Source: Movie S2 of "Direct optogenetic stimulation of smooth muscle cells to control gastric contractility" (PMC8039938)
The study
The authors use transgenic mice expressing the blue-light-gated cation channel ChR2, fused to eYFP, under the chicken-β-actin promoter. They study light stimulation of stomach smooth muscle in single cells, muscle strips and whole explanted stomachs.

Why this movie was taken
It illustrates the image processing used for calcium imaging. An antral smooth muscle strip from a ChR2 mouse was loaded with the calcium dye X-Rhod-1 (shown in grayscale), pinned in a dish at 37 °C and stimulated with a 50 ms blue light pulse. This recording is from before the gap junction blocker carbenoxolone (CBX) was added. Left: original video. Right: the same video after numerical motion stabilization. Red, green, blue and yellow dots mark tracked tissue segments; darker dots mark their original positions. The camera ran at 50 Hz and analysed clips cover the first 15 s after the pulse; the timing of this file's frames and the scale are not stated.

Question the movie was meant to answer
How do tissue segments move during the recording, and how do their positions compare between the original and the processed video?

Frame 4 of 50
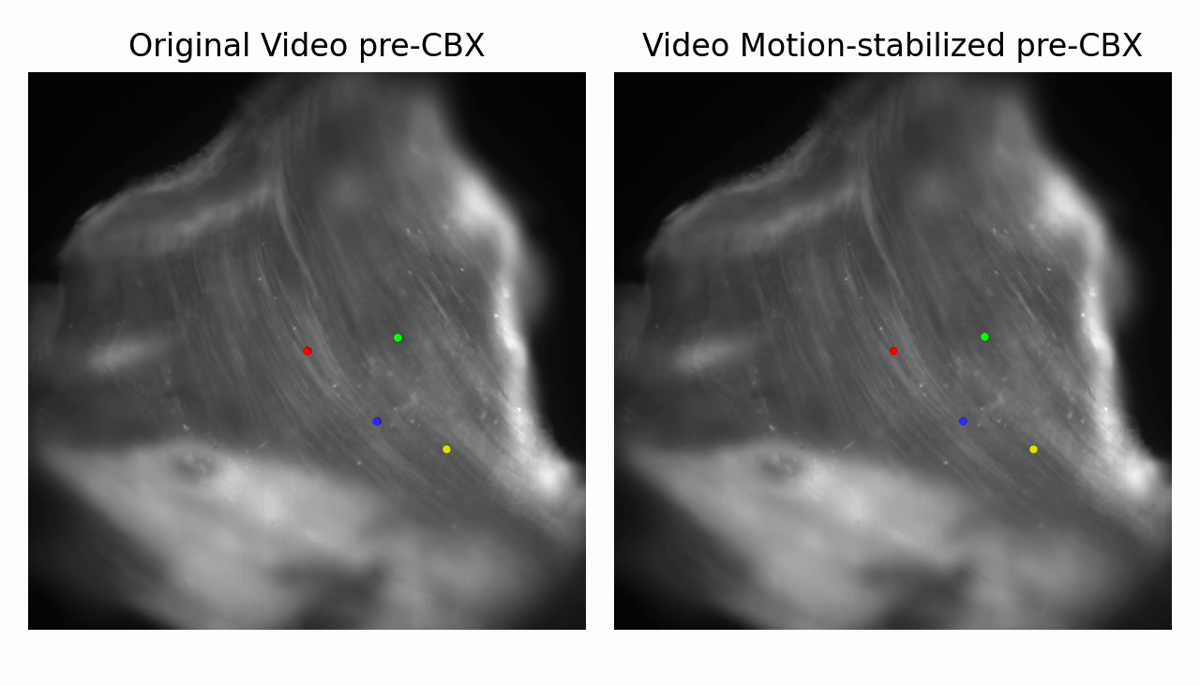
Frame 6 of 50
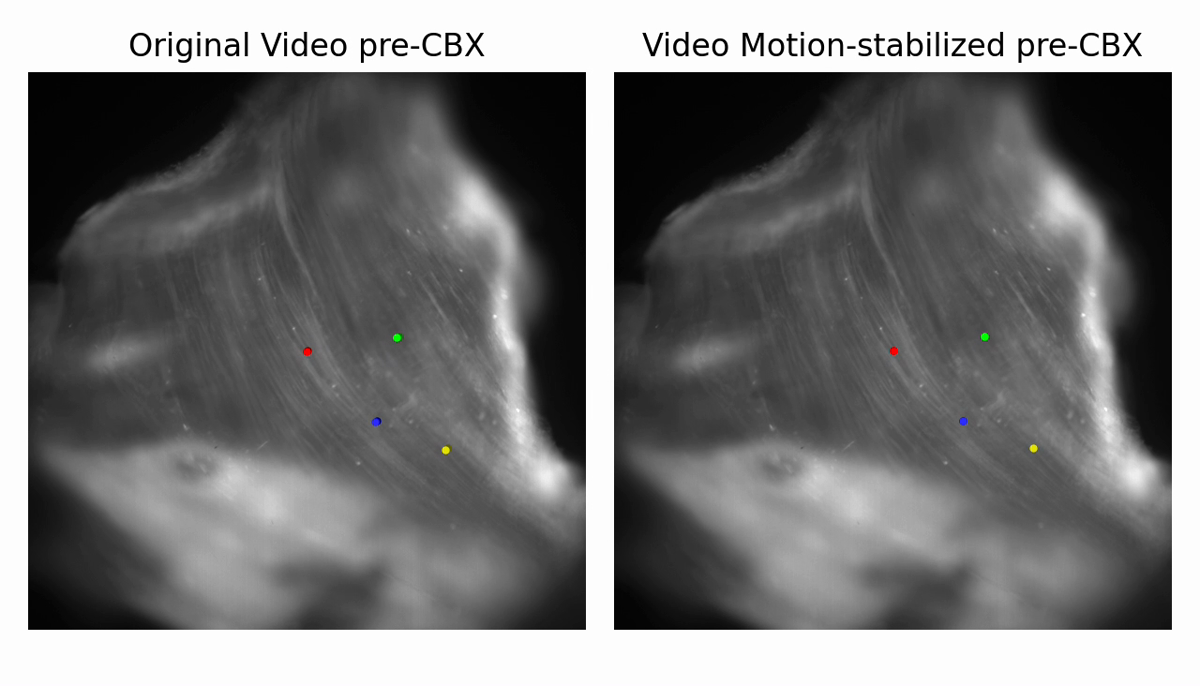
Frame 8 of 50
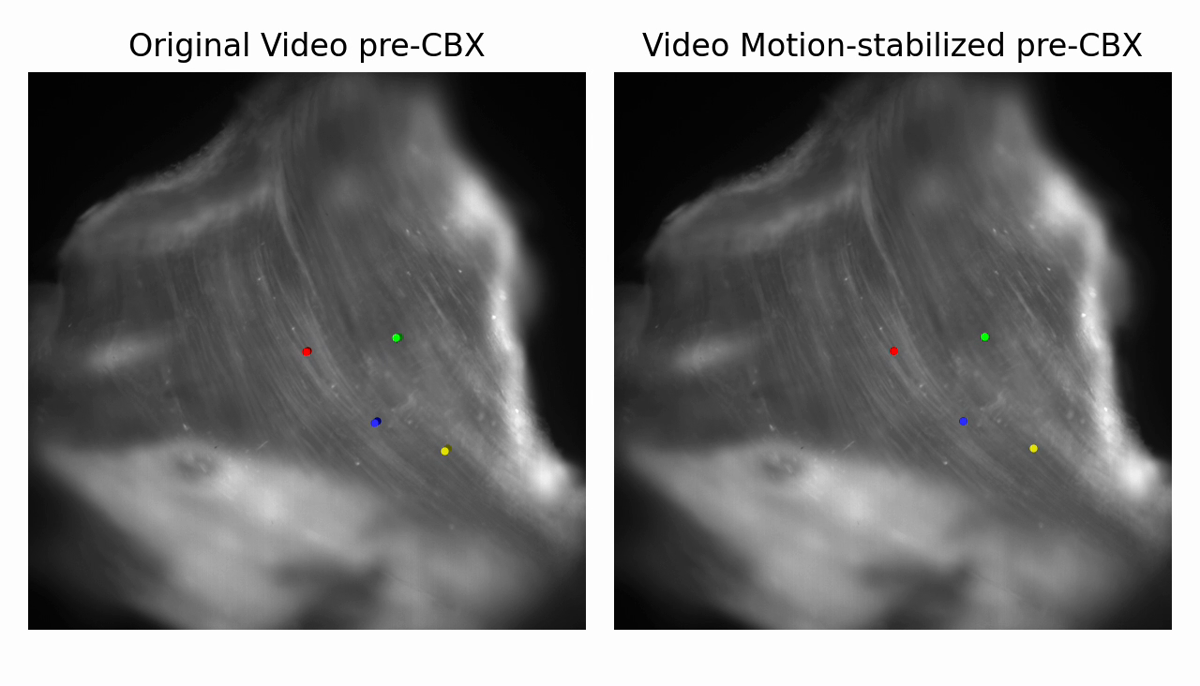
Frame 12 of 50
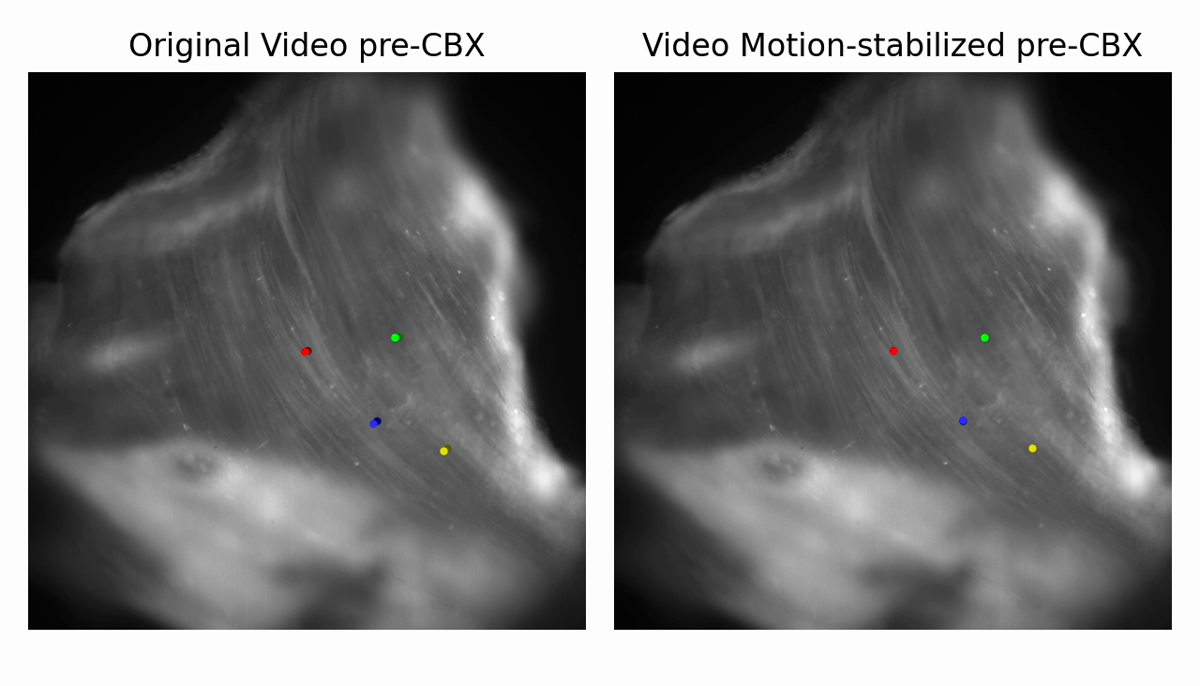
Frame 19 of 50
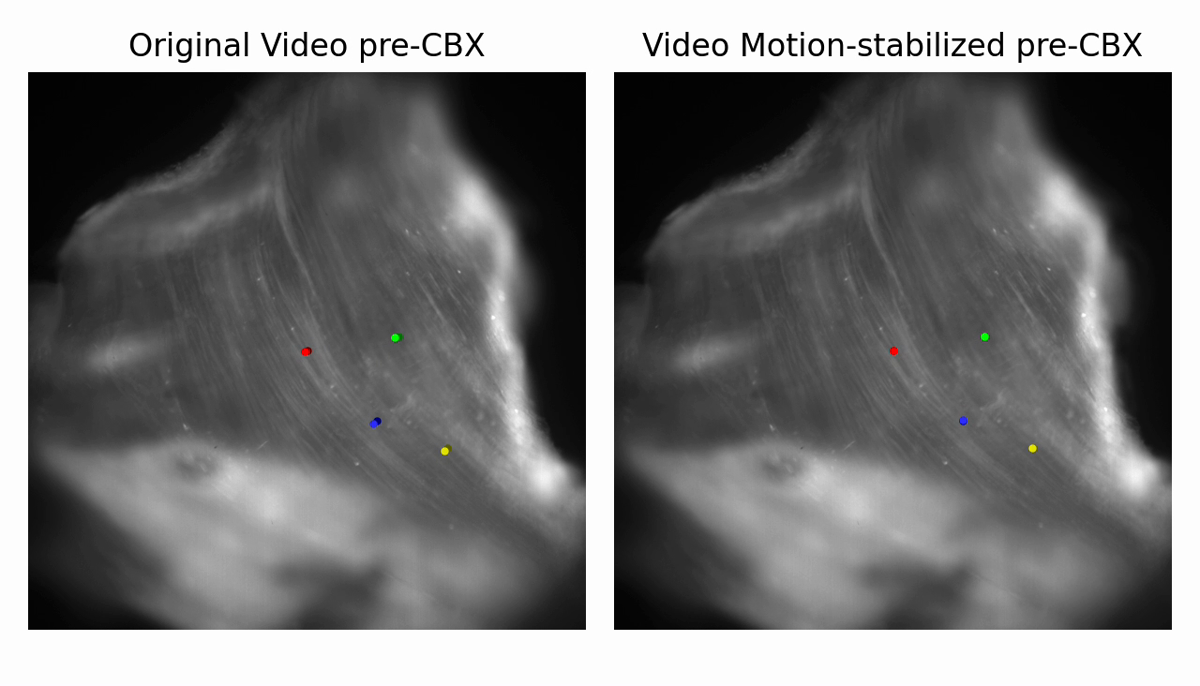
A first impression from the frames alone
The muscle narrows across its visible bundles instead of shortening along them. The tracked segments move mainly across the bundle direction. Displacement rises from almost nothing at the fold to about twice the segment value at the margin, so the sheet narrows by about 1% while its length along the bundles hardly changes. Free shortening of the visible spindle cells should shorten the bundles and thicken them sideways. One explanation is that a layer of another orientation (stomach muscle has circular, longitudinal and oblique layers) or the margin itself does the work and the visible bundles are towed. Another is that the pins hold the visible bundles near-isometric, so they raise force without shortening. If either holds, dye brightness in the visible layer may not map onto the cells producing the motion.

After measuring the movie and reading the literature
Stomach muscle sheet narrows across its visible bundles
In one light-stimulated piece of mouse stomach muscle, the image narrowed by about 1.4% across the visible bundles while they kept their length on average; a crosswise muscle layer or tilting of the sheet in depth could each cause this, and the movies cannot separate the two.

Stomach muscle is built of crossed layers. The question was whether this light-stimulated strip shortens along its visible bundles or narrows across them, and why.

What is missing comes first. There is one strip and one contraction, with no depth sections, pin positions or layer stain, so the cause cannot be proven from these files. A blur test partly favours the main rival.

The narrowing itself is real in the image. Using tissue spots and not the drawn dots, 154 central spots gave -1.37 ± 0.10% across and +0.06 ± 0.07% along the bundles at frame 12. Crosswise strain was negative in 22 of 24 windows, 17 beyond 2 SD; along-bundle shortening beyond 2 SD appeared in 1 of 24. The stabilised panel gave near zero, and imposed strains were recovered. Seven of seven bundle spacings shrank, while eight lines changed length by -0.3 to +0.6%.

It is not uniform. Only 11 of 24 windows show the clean pattern of narrowing with small lengthwise strain, and 6 of 24 lengthen along the bundles. Narrowing is strongest by the lower flap and in places at the margin; the upper centre mainly shears. The drawn dots exaggerate crosswise motion: in S3 the dot moves 4.0 px down, the tissue 1.5 px.

My leading reading, at about 42%, is a crosswise layer contracting while pins hold the visible bundles. Movie S1 shows two crossed eYFP-positive layers in another antral block, and only the mucosa was removed from imaging strips. Fluorescence rises about one frame before motion, but widefield light cannot say in which layer. Nothing identifies the active layer here.

Tilt or curling follows closely at about 38%. A sheet already at 30 degrees needs only 1.5 degrees more. In S3 contrast falls reversibly to 0.81, more at fine than coarse scales, as blur would do, and S2 spots near the margin lose contrast too. Against tilt, spot halos at the margin barely widen and S2 stabilised sharpness does not fall. An argument from bundle bowing was dropped: 84 spots move to the convex side but 47 to the concave.

No repeat is available. S3 is the same strip, S5 looks like it and was too noisy.

The paper plots one pixel's motion and treats motion as an artefact. PMC8164583, opened, already describes crosswise narrowing of unseparated stomach strips. What is left is one measured example of a known kind, cause open.

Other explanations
1. Out-of-plane tilt or curling with an axis along the bundles (about 38%, alone or as the main part). FOR: foreshortening would be crosswise only; 1.5 degrees more suffices for a sheet already at 30 degrees, 10 degrees if flat. In S3 same-tissue contrast falls to 0.81 and recovers. The loss is scale-dependent, as blur gives: at frame 15 gain 0.49 at 0.5-1 px and 0.87 at 2-4 px, back to 0.76 and 0.94 at frame 50. S2 spot contrast falls to 0.81 near the margin and 0.90-0.92 further in, then partly recovers. Narrowing is strongest by the folded edges. AGAINST: spot halo/core at the margin barely widens (+0.02); S2 stabilised sharpness does not fall (1.02-1.04) and original sharpness rises. Warping, compression and the calcium rise confound all blur tests.
2. Margin or edges towing the centre (about 12%). FOR: largest displacement at the margin; half rise slightly earlier there (frame 6.0 against 6.7). AGAINST: calcium rises centrally; displacement plateaus at 4.4-4.7 px over the margin-side half.
3. Free shortening of visible bundles (about 3%). AGAINST: mean along-bundle strain near zero, 1 of 24 windows shortens beyond 2 SD.
4. Magnification change: would be isotropic; rejected.
5. Tracking artefact (about 3%): point-like spots and synthetic warps argue against; the drawn dots are biased.

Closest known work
Nearest: PMC8164583 (opened), pig fundus strips with and without the longitudinal layer. It says strips are not fixed transversally, so fibres of the other layer shorten crosswise and narrow the strip. Same: unseparated stomach layers, narrowing across the lengthwise bundles. Different: pig, force and velocity data with a schematic reading. Left as new: only a measured two-axis strain map in one light-activated mouse strip, with its cause unproven.
PMC5900429 (opened): review of video maps separating circular and longitudinal strain in gut, including rat antrum. Same: two-axis strain. Different: organ scale, no pinned calcium-imaged strip.
PMC4280886 (opened): motion-corrected calcium imaging of myometrium; contraction waveform slower than fluorescence. Same: calcium with deformation. Different: uterus, no along/across result in passages read.
PMC7487973 (listing only): fixed-end muscle deformation; not opened.

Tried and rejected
Aperture problem: rejected with point-like spots and synthetic warps. Magnification change: rejected. S5 as replicate: rejected for noise and overlay colours; S5 edge tracking failed. Drawn dots as strain markers: rejected, about 1 px quantised and mismatched to texture. Bundle bowing as evidence against straightening: withdrawn as weak, 84 convex against 47 concave. Blur tests for tilt: mixed, S3 and S2 spot contrast for, S2 stabilised sharpness and spot widths at the margin against. Timing across the sheet: differences below 1 frame, not decisive.

